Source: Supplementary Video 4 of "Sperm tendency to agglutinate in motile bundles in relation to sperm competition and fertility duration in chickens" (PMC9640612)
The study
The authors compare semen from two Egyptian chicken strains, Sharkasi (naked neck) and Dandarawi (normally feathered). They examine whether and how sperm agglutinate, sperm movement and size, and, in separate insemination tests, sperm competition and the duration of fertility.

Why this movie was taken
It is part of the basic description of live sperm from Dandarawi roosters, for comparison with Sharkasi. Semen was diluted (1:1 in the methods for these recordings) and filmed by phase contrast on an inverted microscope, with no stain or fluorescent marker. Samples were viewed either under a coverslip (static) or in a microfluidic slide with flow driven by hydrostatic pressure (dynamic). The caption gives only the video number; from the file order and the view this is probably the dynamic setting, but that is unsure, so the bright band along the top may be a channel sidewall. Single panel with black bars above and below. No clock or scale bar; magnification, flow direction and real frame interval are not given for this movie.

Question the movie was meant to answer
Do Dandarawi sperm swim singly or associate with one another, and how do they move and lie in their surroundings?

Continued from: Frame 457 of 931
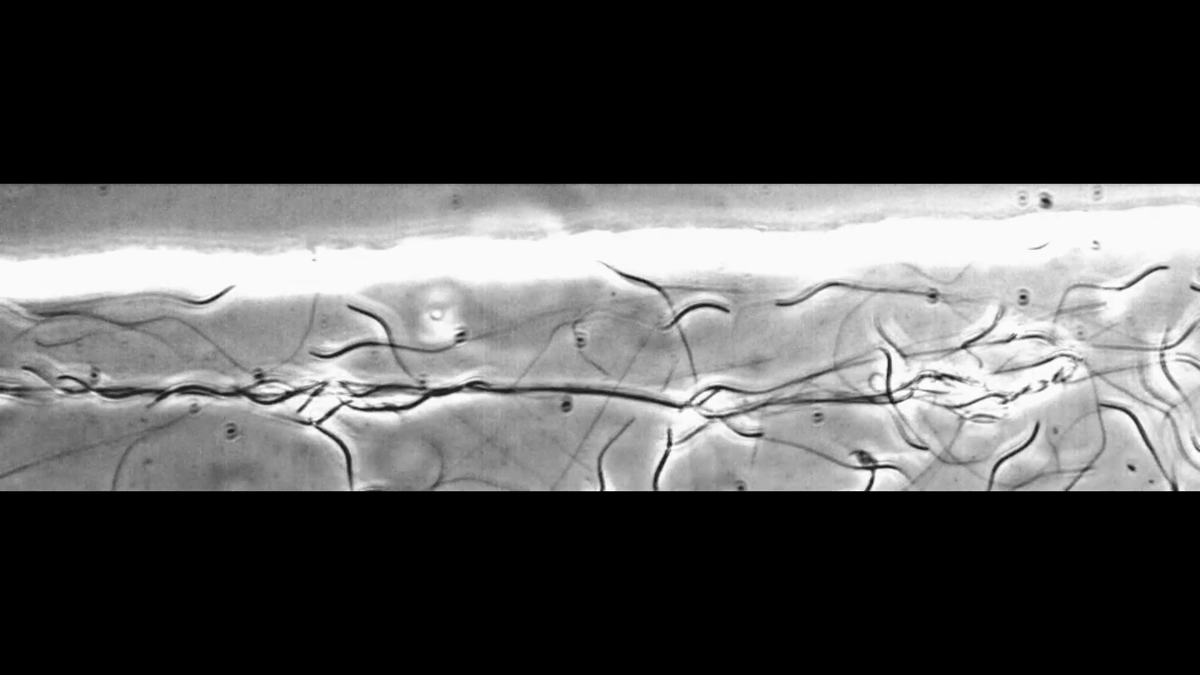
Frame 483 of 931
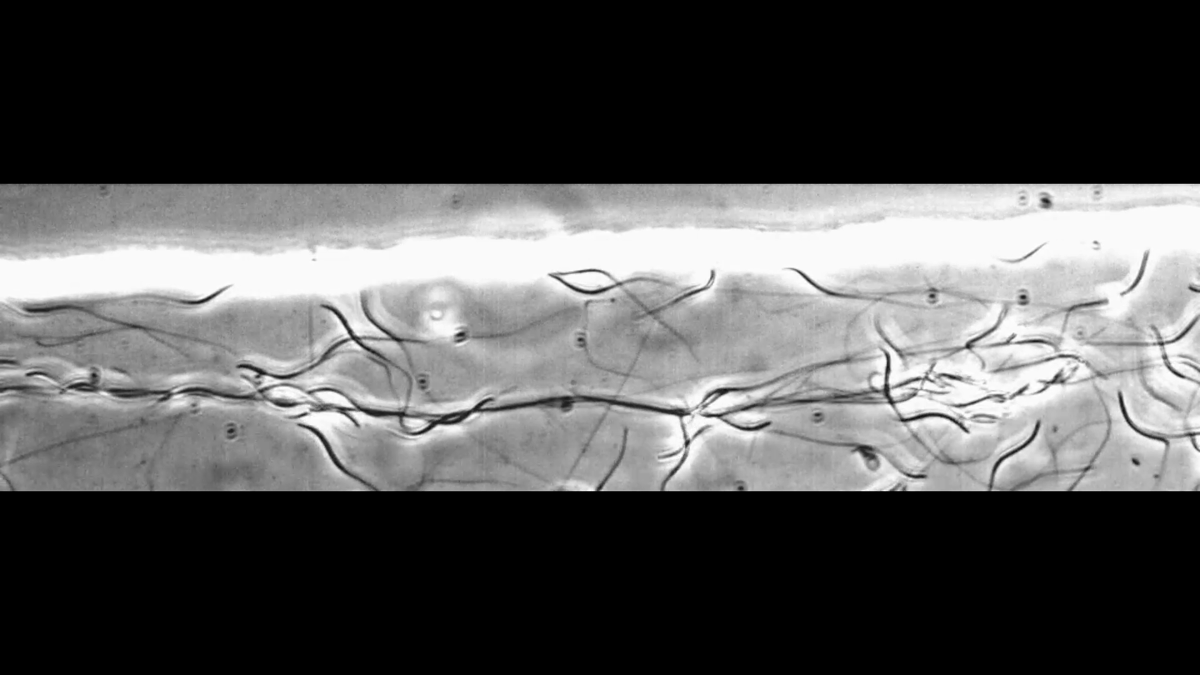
A sperm leaves the bundle by swimming back across it, so the splayed loops I described now act as an exit. From the strand bowing beneath the core, a dark front turns sharply, crosses the line and climbs toward the wall, until a thin tail trails behind it into the same bow. Its bend probably built up while contact held part of the cell, then thrust pulled it free. This favours the bow containing a cell turning outward over one settling into alignment, though a dark segment left in the curve suggests another member still lies there. The core sags beside the loop but stays continuous, so neighbouring contacts probably share the load.

The departing front crosses two sperm already between line and wall without stopping. The former leader, pinned for so long, seems to extend its front to the line's margin, although overlap there obscures its tip.

At the sidewall, one of two crossing sperm advances quickly along the edge, then flexes there with little further gain, while the other stays and bends.

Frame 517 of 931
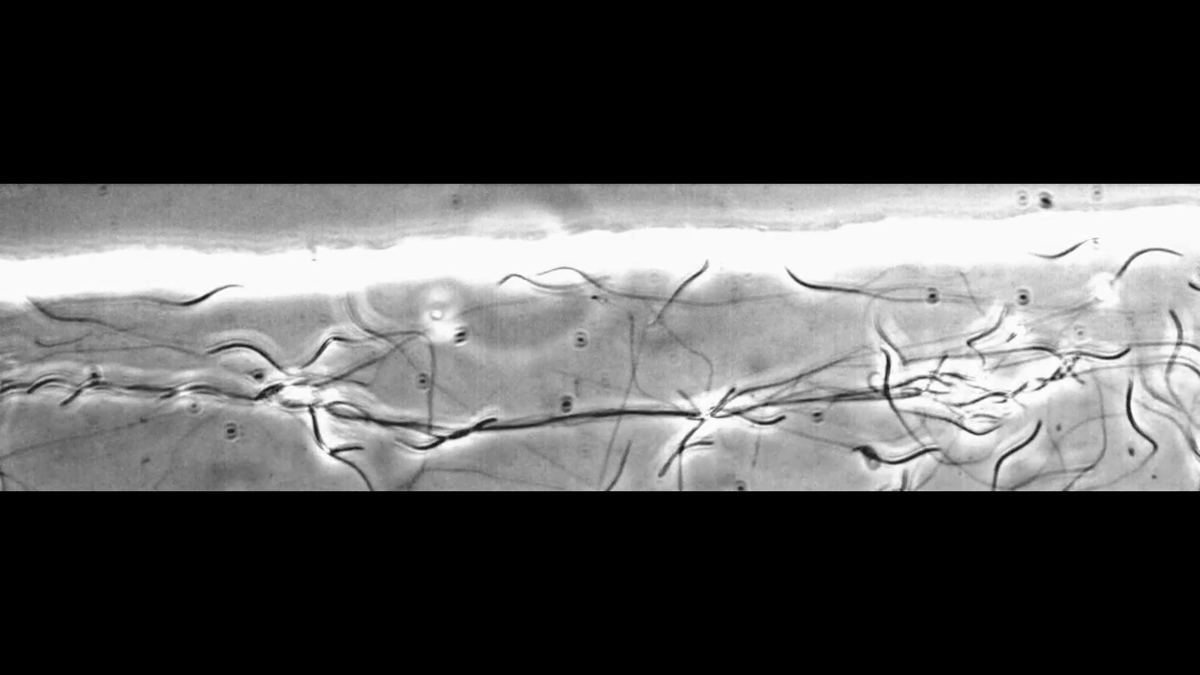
The sperm I described as leaving the bundle has not really escaped. Its dark front swings away from the wall, runs roughly parallel to the cable, then curls down until its tip is back at the cable's edge beside the junction. Its thin tail meanwhile still drops into the old bow, so the cell now arches between two parts of the bundle. Flagellar bends probably steer the front while the hind part stays caught; a tail simply lying across the core would look similar.

The former leader finally gains ground, its front passing the junction and arching free on the wall side, with its hind part stretched behind. From below, the steep sperm pushes its tip into the same junction and is crossed by another flexing front, without aligning. Such meeting points probably gather cells by entanglement as well as any adhesion.

Along the sidewall, one of the crossing pair slides farther along the edge as its partner flexes in place.

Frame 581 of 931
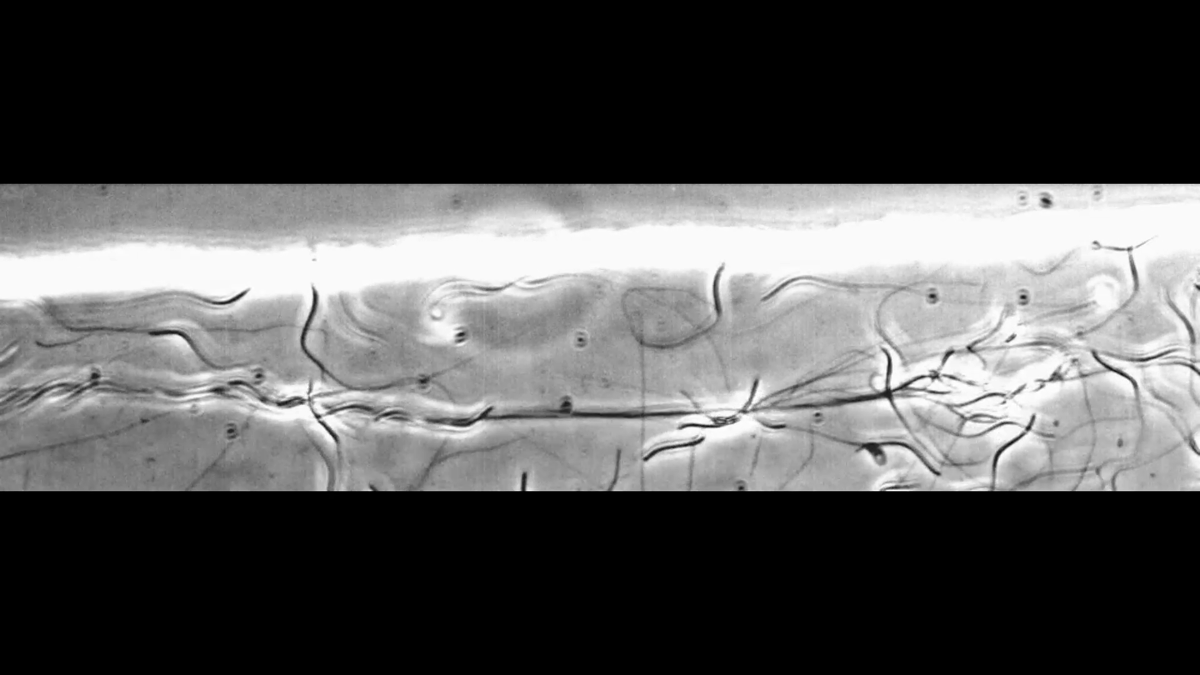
The sperm I said "has not really escaped" now does get away from the bow. It flexes with its tip at the junction, then lifts the tip off and drives its dark front up to the sidewall. Its thin tail no longer drops into the bow but trails beside the cable, so flagellar thrust probably broke or unhooked the last contact. After it goes, the splayed strands at the junction close up and the bow flattens, suggesting that this cell helped strain the cable and that the remaining members, or an underlying strand, hold it together elastically.

The former leader also seems to clear the junction, leaving a thinning tail as its front moves away, though crossing neighbours make its identity uncertain. The steep sperm from below stays caught there, still unaligned.

Farther along, a second crossing point slides steadily toward the tangle, and fronts beneath it turn more nearly parallel to the cable. Such nodes are therefore probably mobile contacts, not fixed glue spots.

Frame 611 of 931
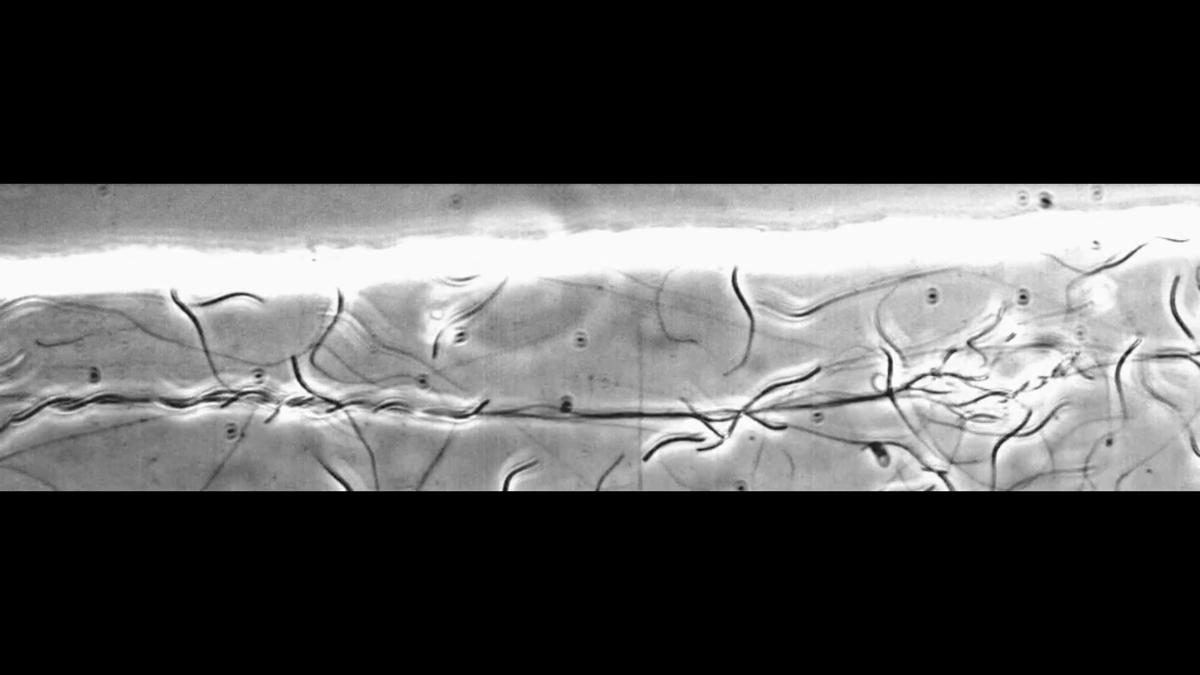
The steep sperm I described as caught at the junction now works its way through. Its tip rises above the cable, meets the escaped cell's curve, then swings off to the other side while more of its dark front emerges. By the end its front arches up while its rear bends into the cable, so contact slows and steers the cell without blocking it.

The escaped cell keeps its tip at the sidewall as its body kinks. What is probably the former leader, lying nearly parallel to the cable after clearing the junction, swings its front up to the wall while its tail still reaches the bundle. A third holds its tip there as its looped tail opens. These cells probably press into the wall by thrust, though adhesion is possible.

The second crossing point stops sliding, so its travel was intermittent; fronts fan out from it, one extending toward the wall. Elsewhere the cable tightens into a braid-like strand, perhaps because neighbours' bends now nest, although focus could sharpen this impression.

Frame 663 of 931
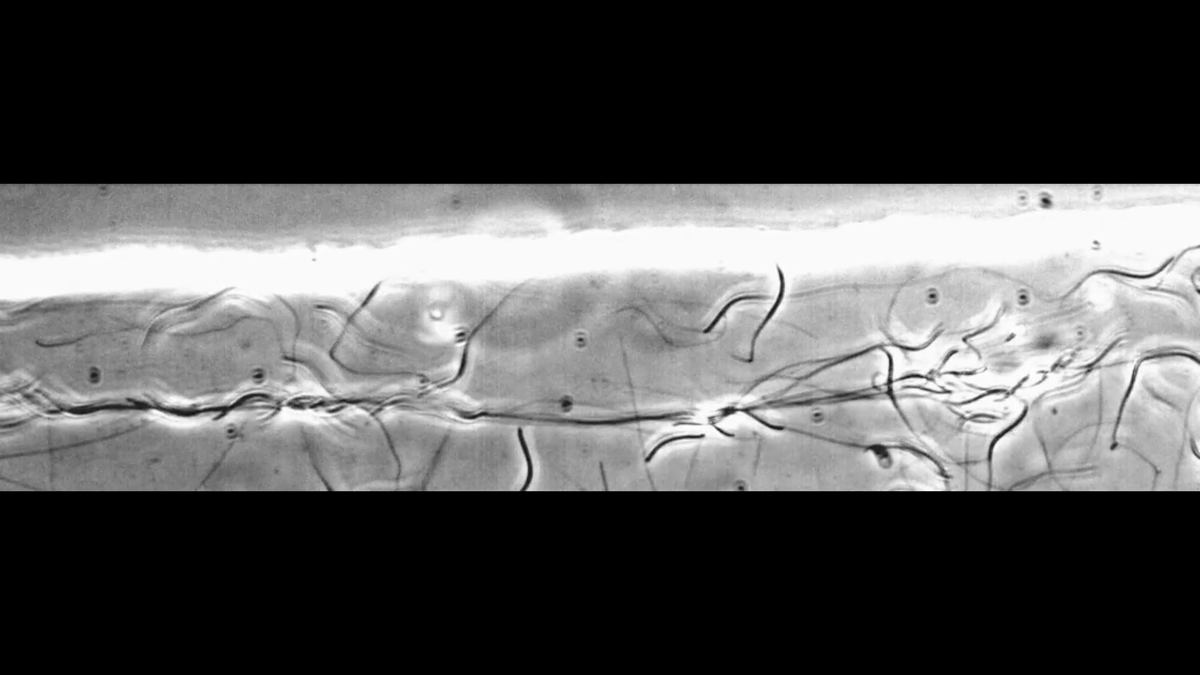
Swimming sperm can leave a contact node without dismantling it. From the second crossing point, the front I described as extending toward the wall instead drives obliquely outward, arches, then levels off beside the cable and enters the tangle, drawing thinner tail segments out behind it. The node stays put, so this cell probably pulls its hind part through loose contacts by flagellar thrust. Two fine strands remain along its path, so a companion may be travelling with it.

At the wall, what is probably the former leader turns its front along the edge, slides past a wall-associated cell pointing the other way, then curls back toward the cable. The wall therefore guides this cell for a while without trapping it. The crossed cell keeps flexing and its tip creeps along the edge, so crossing produces no lasting capture, though the two may lie at different depths.

Farther along, a third sperm sweeps down from the wall and bends its front along the cable's margin, a possible new recruit. From below, another nears the cable but remains steep and separate.

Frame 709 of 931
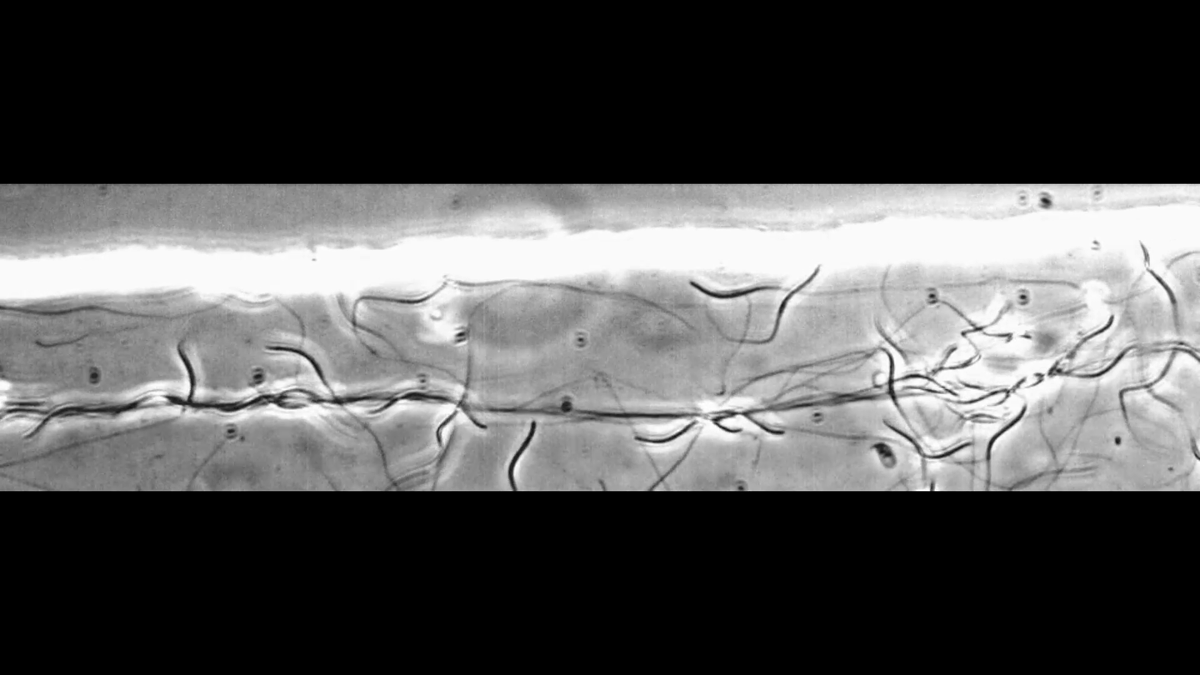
Sperm cross the cable here more than they join it. The sperm I called "a possible new recruit" swings its front off the margin, pushes its tip through, and is soon kinked on the far side with only its thin tail still reaching back toward the wall, so lying alongside did not capture it.

A second sperm, earlier curling away from the wall, descends in alternating sweeps as its blurred front sharpens, so it has probably swum into the cable's depth. It meets the cable almost at right angles and its tip just pokes beyond. Close by, another front swings free of the cable toward the wall, its rear still at the core. The core stays continuous throughout, and nearby loops draw into a tighter braid.

Two sperm near the wall cross while heading opposite ways; one creeps along the edge, the other mainly flexes. From below, the steep sperm beats from side to side but stalls just short of the cable, perhaps held by its tail, which I cannot see.

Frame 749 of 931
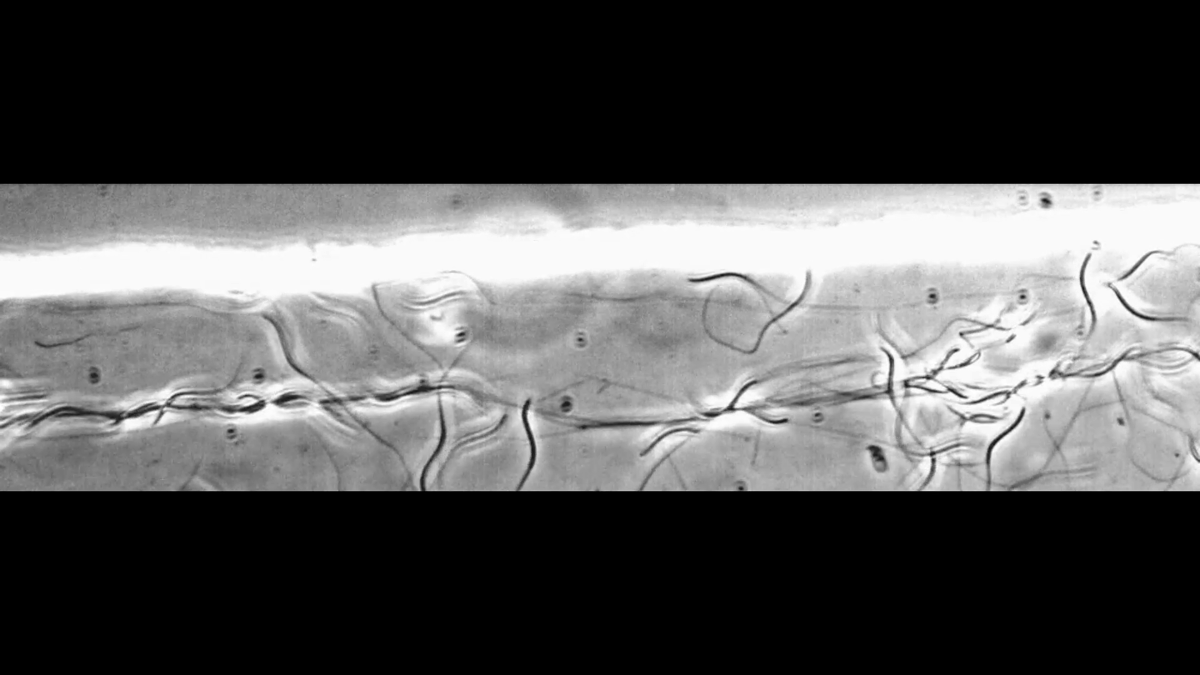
The cable recruits a sperm that arrives almost at right angles, so I spoke too soon in saying sperm here mainly cross rather than join. This cell's front swings as its tip works past the core, then its dark segment bends round and settles lengthwise among the strands, leaving a thin tail rising behind. Flagellar bending probably turns the front until neighbours guide it; adhesion could then help hold it, though stacking at another depth remains possible.

Other cells leave: the front that had swung free beside it climbs to the sidewall, and the kinked cell straightens and swims away below, its tail trailing back to the cable. From the tangle, another front also extends to the wall.

The steep sperm from below, which I had called stalled, slowly gains the cable's edge. Here the core thins as thick segments separate, with only fine strands still visible between them, so the cable's continuity probably depends on overlapping members that can slide apart.

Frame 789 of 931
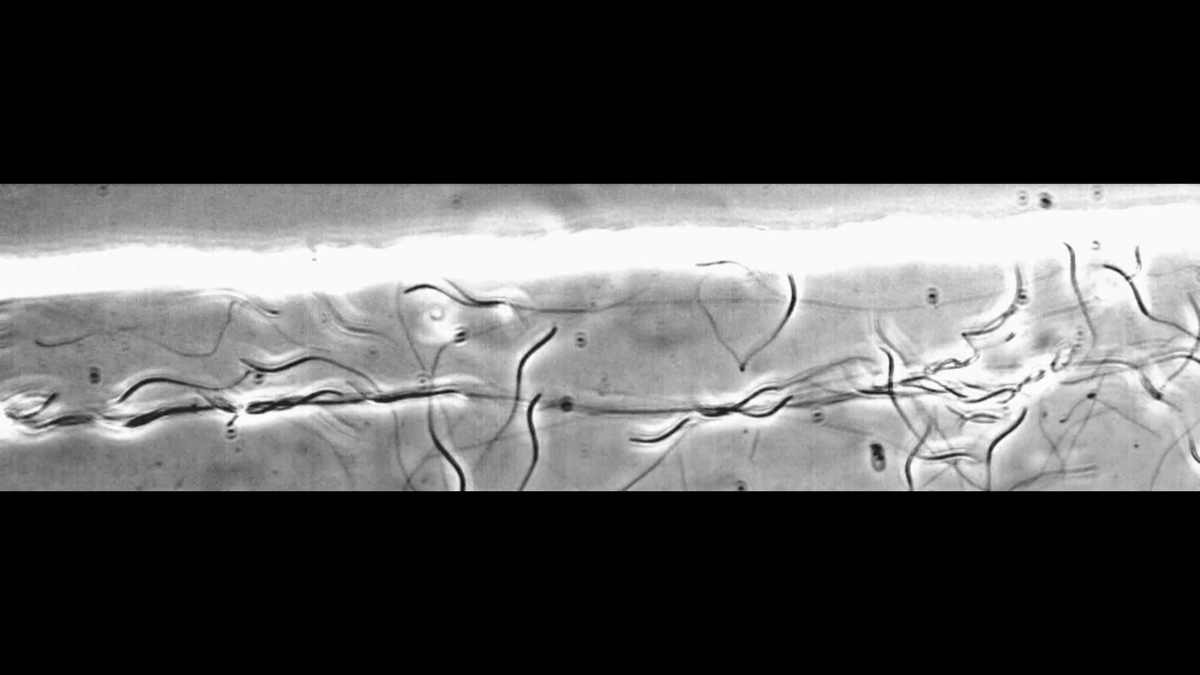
The cable loses hold of the sperm I described as recruited, so that settling was temporary. Its hind part still rises from the core while its dark front first opens a loop, then lifts clear and lies beside the cable, arching and dipping with little further advance. Flagellar bending probably peeled the front away sideways. The core it leaves draws together into a compact rod, so remaining members pack closely without it.

Nearby, the front that had climbed to the sidewall swings back and arches alongside the cable, unattached along most of its length: another brief wall visit.

From below, a second sperm sharpens into focus, passes the steep one still working at the cable's edge, and drives its dark front across to the wall side. It crosses where the core is only fine strands, so fewer contacts may resist it, though it could be passing at another depth.

Near the wall, another sperm sways as it advances along the edge.

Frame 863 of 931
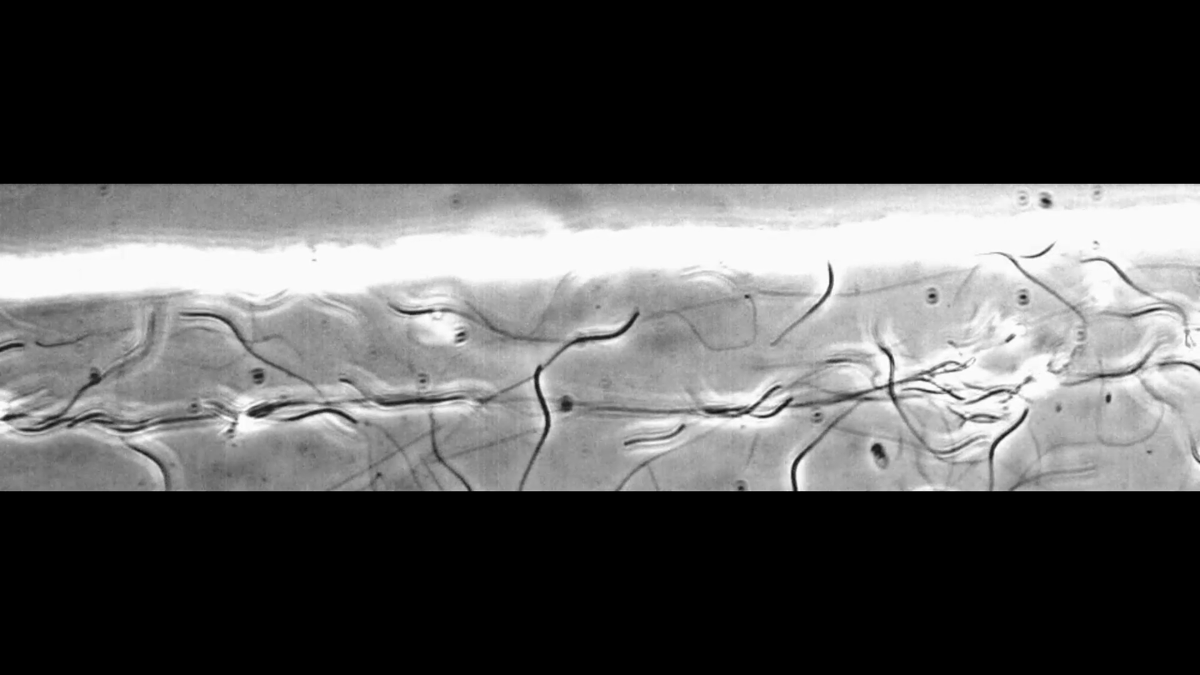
The cable sheds sperm to both sides, and one cell crosses its thick part about as readily as another crossed the thin part. Near one end, the sperm that had settled and peeled off stops merely flexing: its dark front steepens, dives past the densely packed core and swims out on the far side. I had guessed that fine strands offer less resistance, but this passage does not support that idea. Nor does it refute it: the front emerges blurred and then sharpens, so the cell probably slipped past the core at another depth and met little of it. The core is continuous again afterward.

Beside it, two other fronts climb to the sidewall with their hind parts still reaching back to the cable; one blurs as it nears the wall, again implying movement in depth. At the thin stretch, the cell that had crossed from below bends wallward, and the steep one finally pushes its tip through behind it. Another front sweeps down out of the tangle. Flagellar thrust in different directions probably keeps these contacts temporary, while enough overlapping members remain to preserve the cable.

